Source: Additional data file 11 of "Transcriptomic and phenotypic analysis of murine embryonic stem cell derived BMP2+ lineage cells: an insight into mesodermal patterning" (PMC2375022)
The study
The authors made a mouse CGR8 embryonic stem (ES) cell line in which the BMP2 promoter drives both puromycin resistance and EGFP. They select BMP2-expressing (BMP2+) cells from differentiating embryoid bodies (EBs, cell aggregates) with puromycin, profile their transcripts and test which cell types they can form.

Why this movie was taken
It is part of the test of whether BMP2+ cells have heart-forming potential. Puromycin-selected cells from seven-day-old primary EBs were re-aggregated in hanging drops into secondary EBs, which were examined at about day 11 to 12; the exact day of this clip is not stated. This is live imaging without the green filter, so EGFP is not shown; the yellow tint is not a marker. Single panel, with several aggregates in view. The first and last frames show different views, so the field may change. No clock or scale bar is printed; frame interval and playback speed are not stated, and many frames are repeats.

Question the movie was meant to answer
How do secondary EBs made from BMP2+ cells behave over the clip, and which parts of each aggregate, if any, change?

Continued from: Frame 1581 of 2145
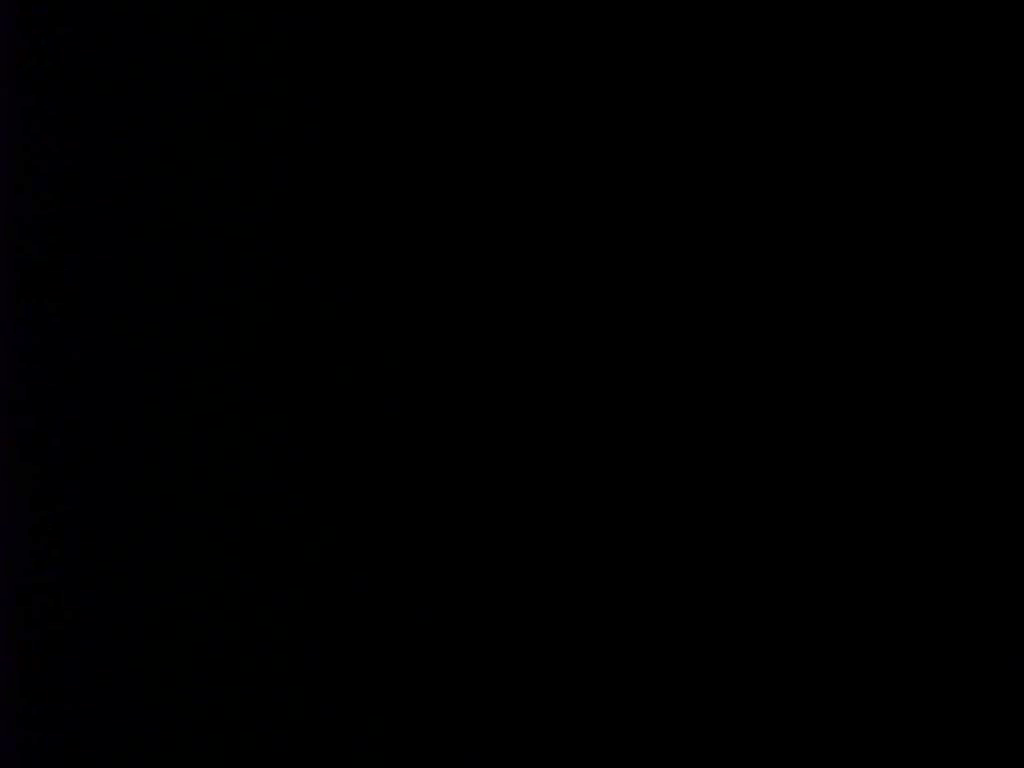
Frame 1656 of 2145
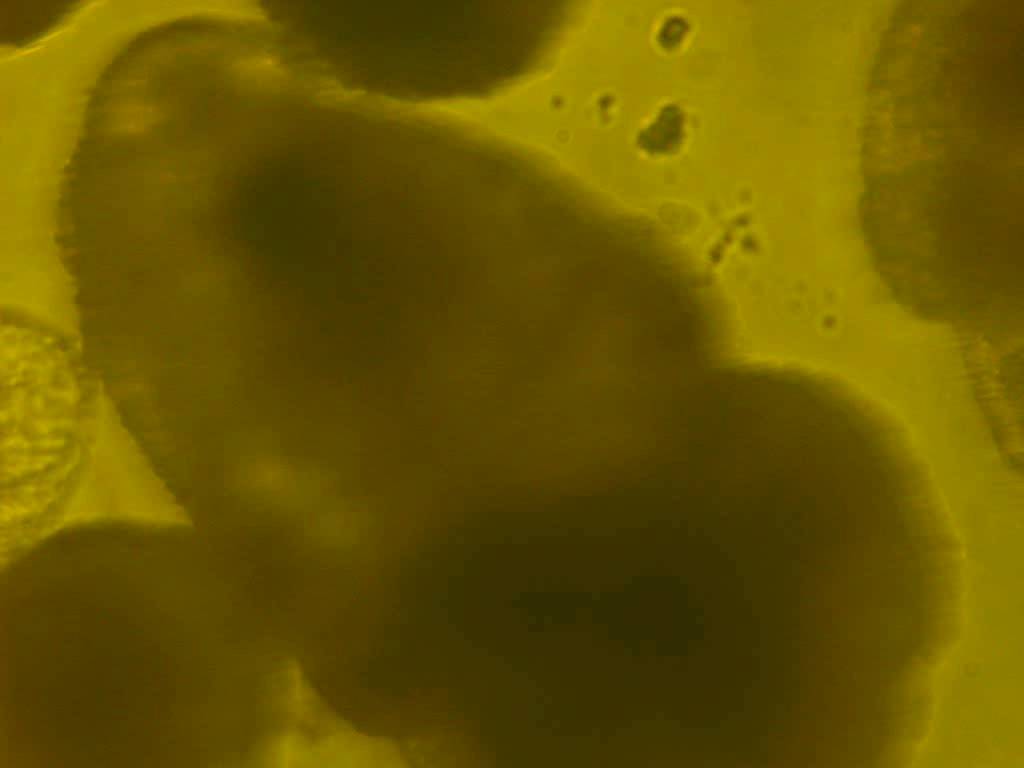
The BMP2+ derived tissue seen when the image returns, between frames 1653 and 1656, is probably another group of secondary embryoid bodies. Its layout differs from the group described earlier, so no growth, fusion or contraction can be inferred across the dark stretch.

Two broad lobes, each with a dense core, join at a notch in the outer contour. Two aggregates may have adhered and begun to merge, with surface tension not yet rounding them into one, but overlap in depth could look similar. A neighbour has a pale, coarsely bubbled texture, so it is probably thinner or more vacuolated than the dense bodies. Loose cells or fragments lie in the open medium.

The elongated lobe's outer rim and a separate aggregate across the medium show fine, comb-like serration, while the loose particles look smooth. If this is video interlacing, those edges were moving during capture, possibly pulled by a contraction. One view cannot separate that from compression or stage movement, so beating is not yet shown here.

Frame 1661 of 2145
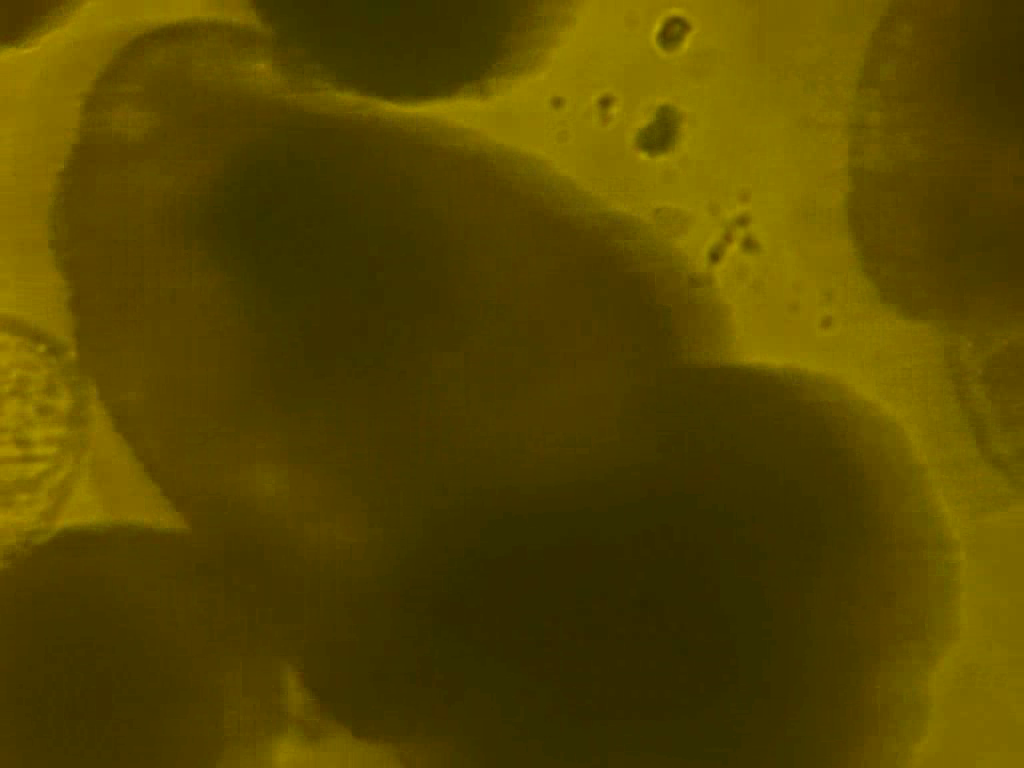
The tissue of this group is moving, most strongly at two places. The elongated lobe's outer flank and the upper part of its dense core shift outward, away from the notch, while the joined lobe's far rim barely moves. The separate aggregate across the medium moves inward by a similar amount. The loose cells and fragments between them stay almost fixed, so stage movement, which I left open earlier, cannot explain most of this shift, and the comb-like edges were probably real motion.

Unequal displacement within the joined body fits a local contraction pulling or pushing softer tissue, or elastic recoil after one. The outward flank could be relaxing, or bulging as deeper muscle shortens. However, both moving regions shift the same way despite the medium between them, so hidden contacts, or medium rocking aggregates while settled debris stays put, could also contribute.

No return stroke is visible yet, so rhythmic beating is not established. The general dimming also affects cell-free medium and is not a tissue response.

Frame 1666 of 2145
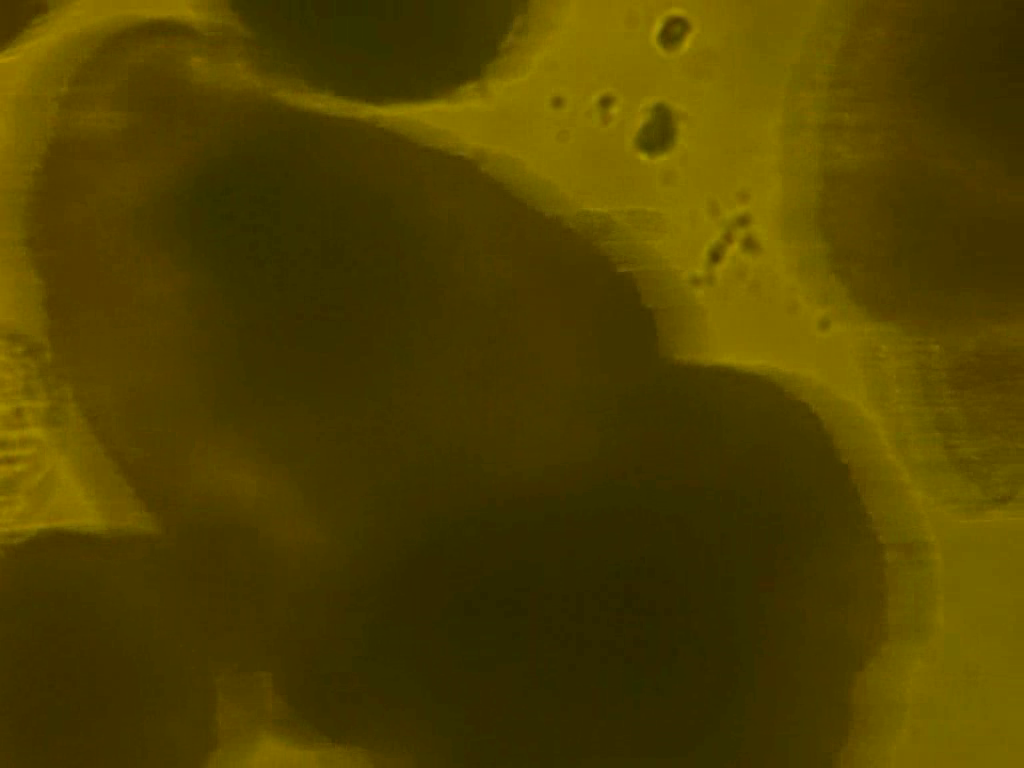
The whole group of secondary embryoid bodies is sliding together, in the same direction as the previous shift. The joined lobes, their touching neighbours and the aggregate across the medium all move, including the far rim that had barely shifted before. Each border appears doubled because two positions are blended in one view. The offset is similar on both sides of the joined body, so its width is roughly preserved, as expected for tissue carried along without shortening.

The loose cells and fragments stay fixed, and the retreating notch exposes another particle, so this debris probably rests on the dish while the aggregates are only weakly attached, if at all. Medium flow or a knock to the dish is the simplest cause. A strong contraction rocking linked aggregates remains possible, though it explains the separate aggregate less well.

My earlier reading of local contraction or recoil in this joined body now looks weaker. No return stroke is visible, so beating is still undemonstrated in this group.

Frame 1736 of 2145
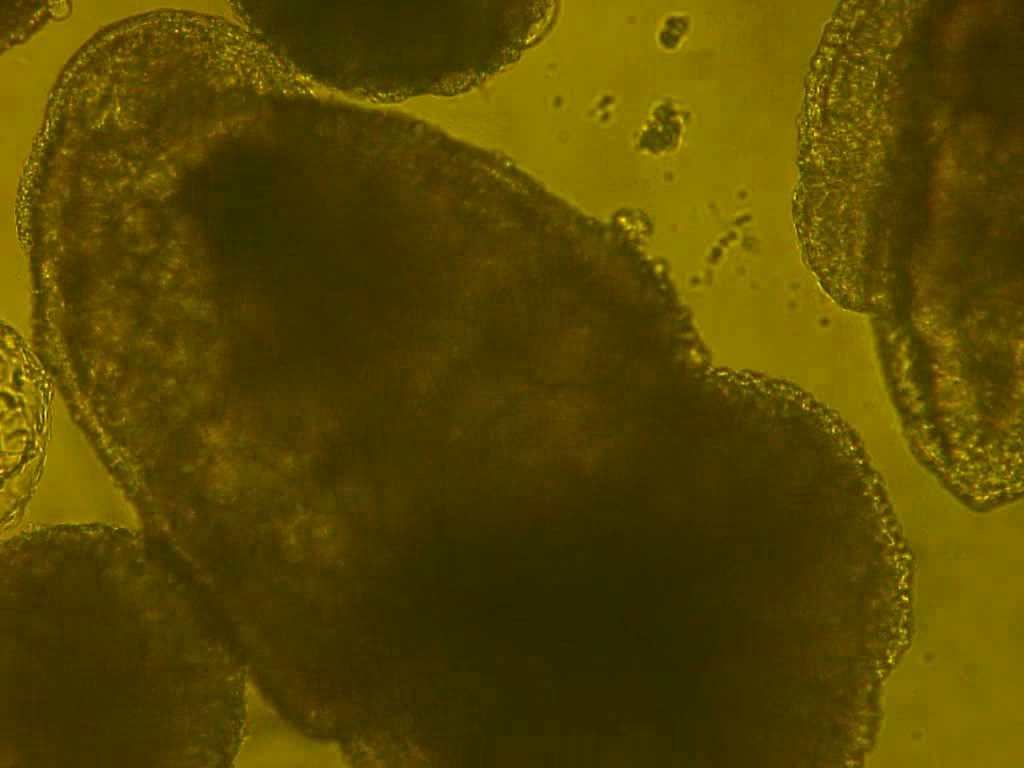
The secondary embryoid bodies first come to rest together. By about frame 1678, after overshooting, the joined lobes and the aggregate across the medium settle between the two positions blended earlier, nearer the later one, while fixed debris marks the dish. A shared shift that dies out fits floating or weakly attached tissue in moving medium better than beating.

Once the joined body is still, it shows a much smaller movement of another kind. At about frame 1717 the notch and the joined lobe's rim jerk inward while the elongated lobe's outer flank moves to meet them, and all are back by the next views. The separate aggregate and the debris do not follow, so this is probably a brief contraction inside the joined body, though one twitch does not establish a rhythm.

Sharper focus, gained mainly between frames 1689 and 1713, exposes the tissue's organisation. Small rounded cells bead the joined lobe's rim, possibly as a loose epithelium-like covering. One rounded cell near the notch moved with its lobe, so it is probably attached. The separate aggregate has a granular margin, a dark inner band and a paler strip, suggesting layers or a fold. The bubbled neighbour has a distinct thin wall, so it may be a fluid-filled, cystic body. None of these features identifies a cell type.

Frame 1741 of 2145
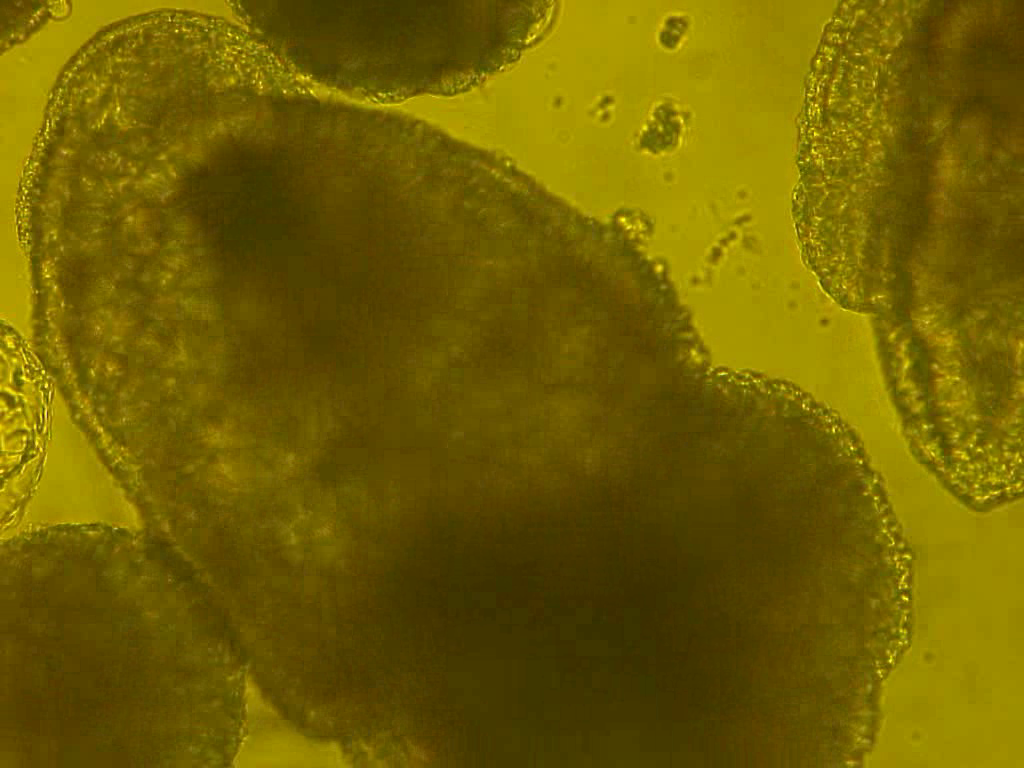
The secondary embryoid bodies stay at rest: the joined lobes' rim, the notch with its attached rounded cell and the separate aggregate all keep their places relative to the fixed debris. The sway has not resumed, and no patch shortens. Five frames could easily fall between spontaneous beats, so this hardly tests for working heart muscle.

The cell-free medium brightens along with the tissue, so illumination or exposure changed; the cells have not thinned, cleared or relaxed. The extra light does show that the joined body's interior is uneven. The elongated lobe's darkest tissue is a small patch near its outer end, and a paler zone separates it from the other lobe's broad dense core. Two separate thick regions fit the earlier idea of two aggregates adhering without fully merging, although one unevenly thick body could look the same. The darkness still reflects optical path and packing, and cannot show whether the core cells are alive or contractile.

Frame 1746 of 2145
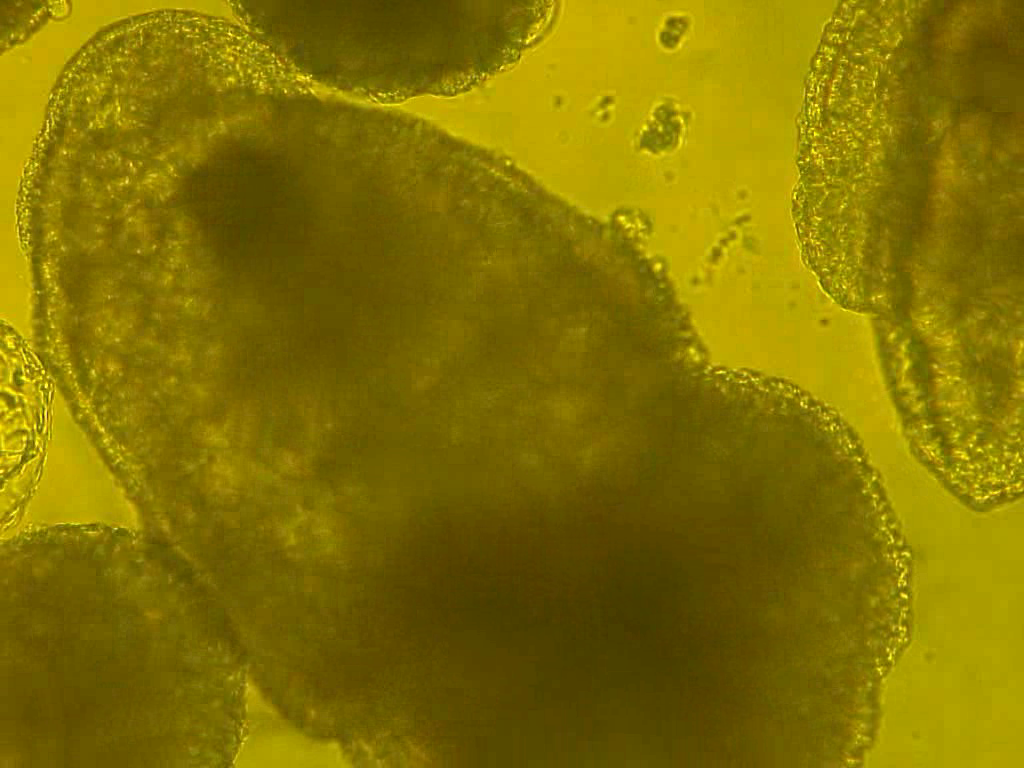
The joined body twitches again in this interval. By about frame 1745 the notch and the joined lobe's rim have moved inward by about 0.3% of the body's width, with a slighter opposing shift of the elongated lobe's outer flank, while the separate aggregate and the fixed debris hold still. This repeats the movement of about 28 frames earlier, so a spontaneous rhythm is becoming likely: a patch of coupled cardiomyocytes within the joined body probably shortens and draws both ends toward its interior.

Tissue and cell-free medium brighten together once more, so the dense cores look paler because more light reaches the camera, not because their cells have loosened or cleared. The added light shows that the joined lobe's core grades from a smaller, darkest centre into less opaque tissue, so the broad dense core I described earlier was partly underexposure. The elongated lobe's compact dark patch stays distinct, and mottled, more translucent tissue lies between the two. That still fits two aggregates that have adhered, each thickest near its own centre, but a single unevenly thick body remains possible. Neither cell type nor viability can be read from this.

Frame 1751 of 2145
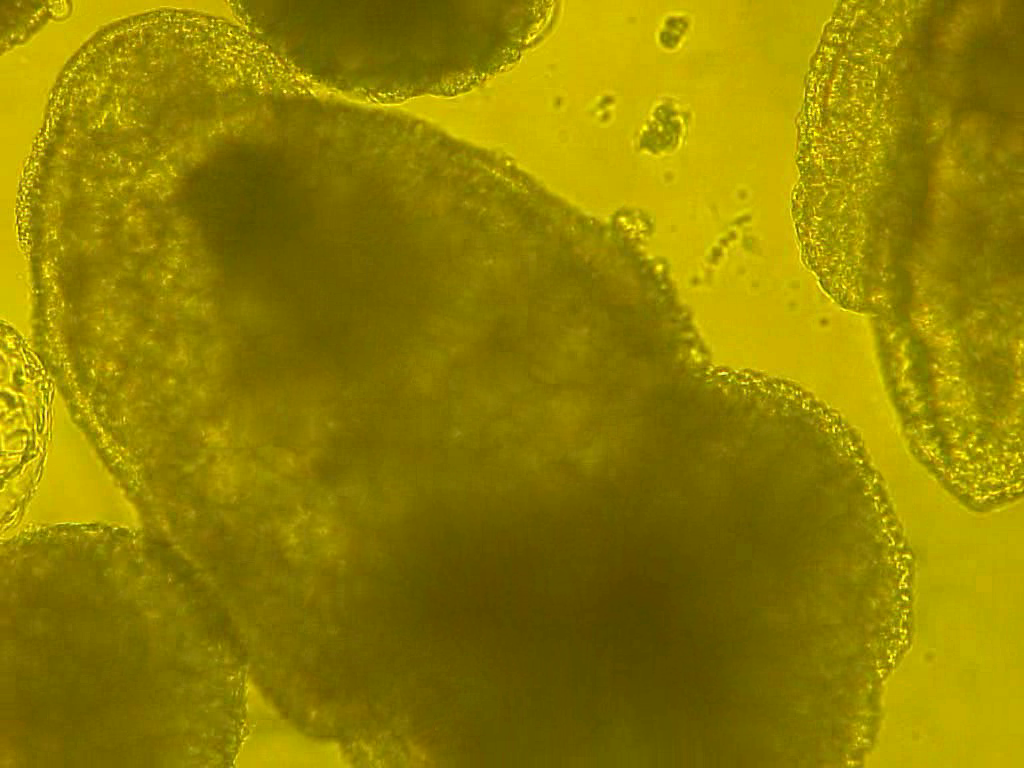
The joined body relaxes. Its notch and beaded rim, drawn inward at about frame 1745, are back at their resting places by about 1749, while the separate aggregate and the debris have not moved. This quick recoil completes the twitch and fits muscle that shortens and is then pulled back by the elastic tissue around it. No new contraction or sway follows within these few frames.

Tissue and cell-free medium brighten slightly again, so the paler interior reflects more light reaching the camera, not loosening or clearing of its cells. A faint, fine line now shows in the mottled tissue inward of the notch. The line appears as exposure improves, so better light or clearing compression probably revealed it, rather than a new furrow forming. It could be a fold or part of a boundary between two adhered aggregates, but it cannot be traced across the body, so it does not settle whether the lobes were once separate.

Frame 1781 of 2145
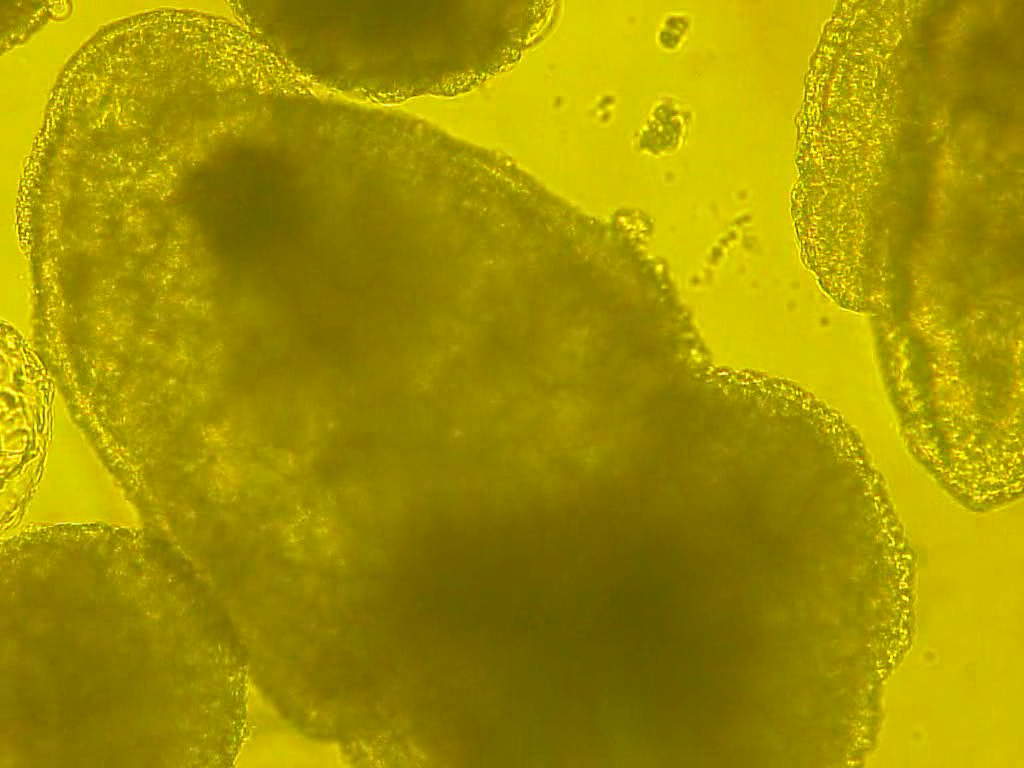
The joined body twitches once more, at about frame 1773, again about 28 frames after the previous beat. The notch and the joined lobe's rim move slightly inward, the elongated lobe's outer flank moves the opposite way, and both recover by about frame 1781. Three equally spaced twitches make spontaneous beating the likeliest cause, though the movement is far smaller than in the first group, so the muscle may be sparse, deep or held back by thick passive tissue. The separate aggregate's scalloped margin and the debris do not share the beat, and the sway has not returned.

Tissue and cell-free medium go on brightening together, so the paler interior is still not a tissue response. The elongated lobe's compact dark patch now stands apart more clearly, because the tissue around it transmits the added light while the patch stays opaque. It is therefore probably a local thick or dense knot of cells, of unknown type and viability.

The faint line I noted inward of the notch is no longer clear despite the better light, so it was probably compression texture and should not count as evidence for a fold or boundary.

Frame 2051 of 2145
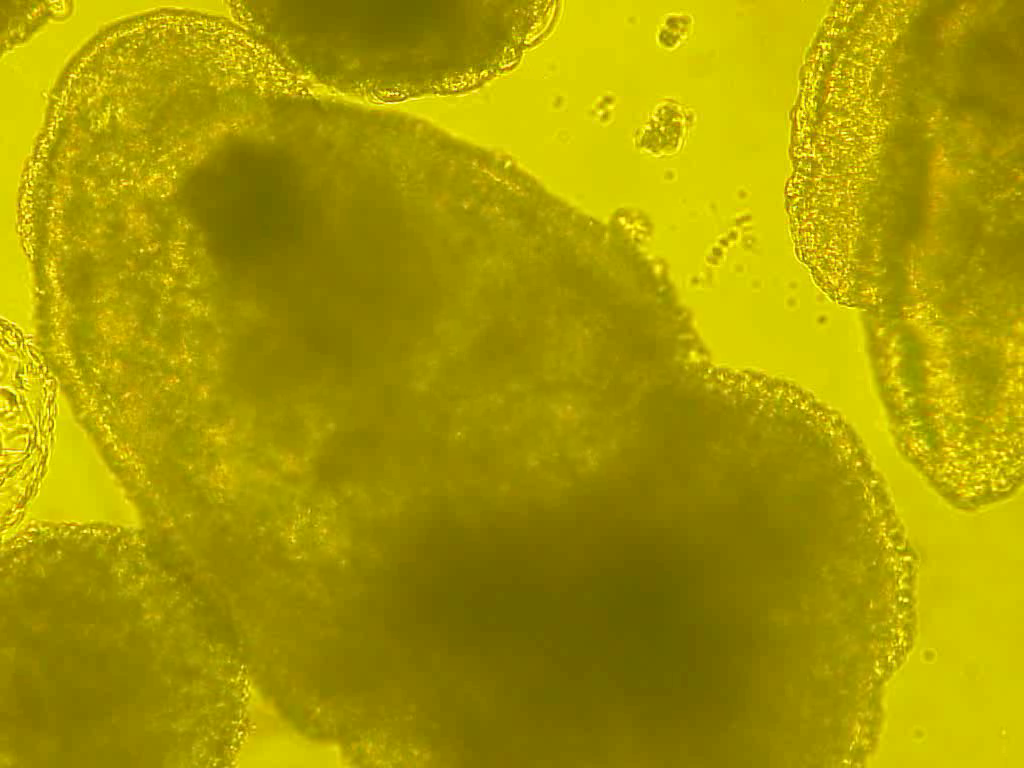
The joined body beats throughout this interval, about nine times. In each twitch the notch and the joined lobe's rim draw inward while the elongated lobe's outer flank moves toward them, by about 0.3% of the body's width, and they spring back within a few frames. The two ends converge, which means shortening inside the body and not drift. The beats are now nearly 32 frames apart rather than 28, so pacemaking is probably slowing, perhaps from cooling, which nothing here measures. Both lobes move in the same beat, so force at least, and perhaps excitation, crosses the junction between them.

The separate aggregate shows no such twitch. It creeps slightly toward the joined body without a return stroke while the debris stays fixed, its lower tip moving further than its flank, so slow settling or tilting of weakly attached tissue is likelier than a muscle pull.

Focus changes around frame 1871 and then partly reverses, so the sharpening and blurring of rims is not cell rearrangement. That plane briefly shows the separate aggregate's granular lobe with a double-contoured margin that curves inward over the neighbouring tissue. The outer band is probably a cell layer covering the lobe, as an epithelium would, though its identity is unknown. The lobe therefore seems to overlap the tissue beside it in depth, which refines my earlier "layers or a fold".

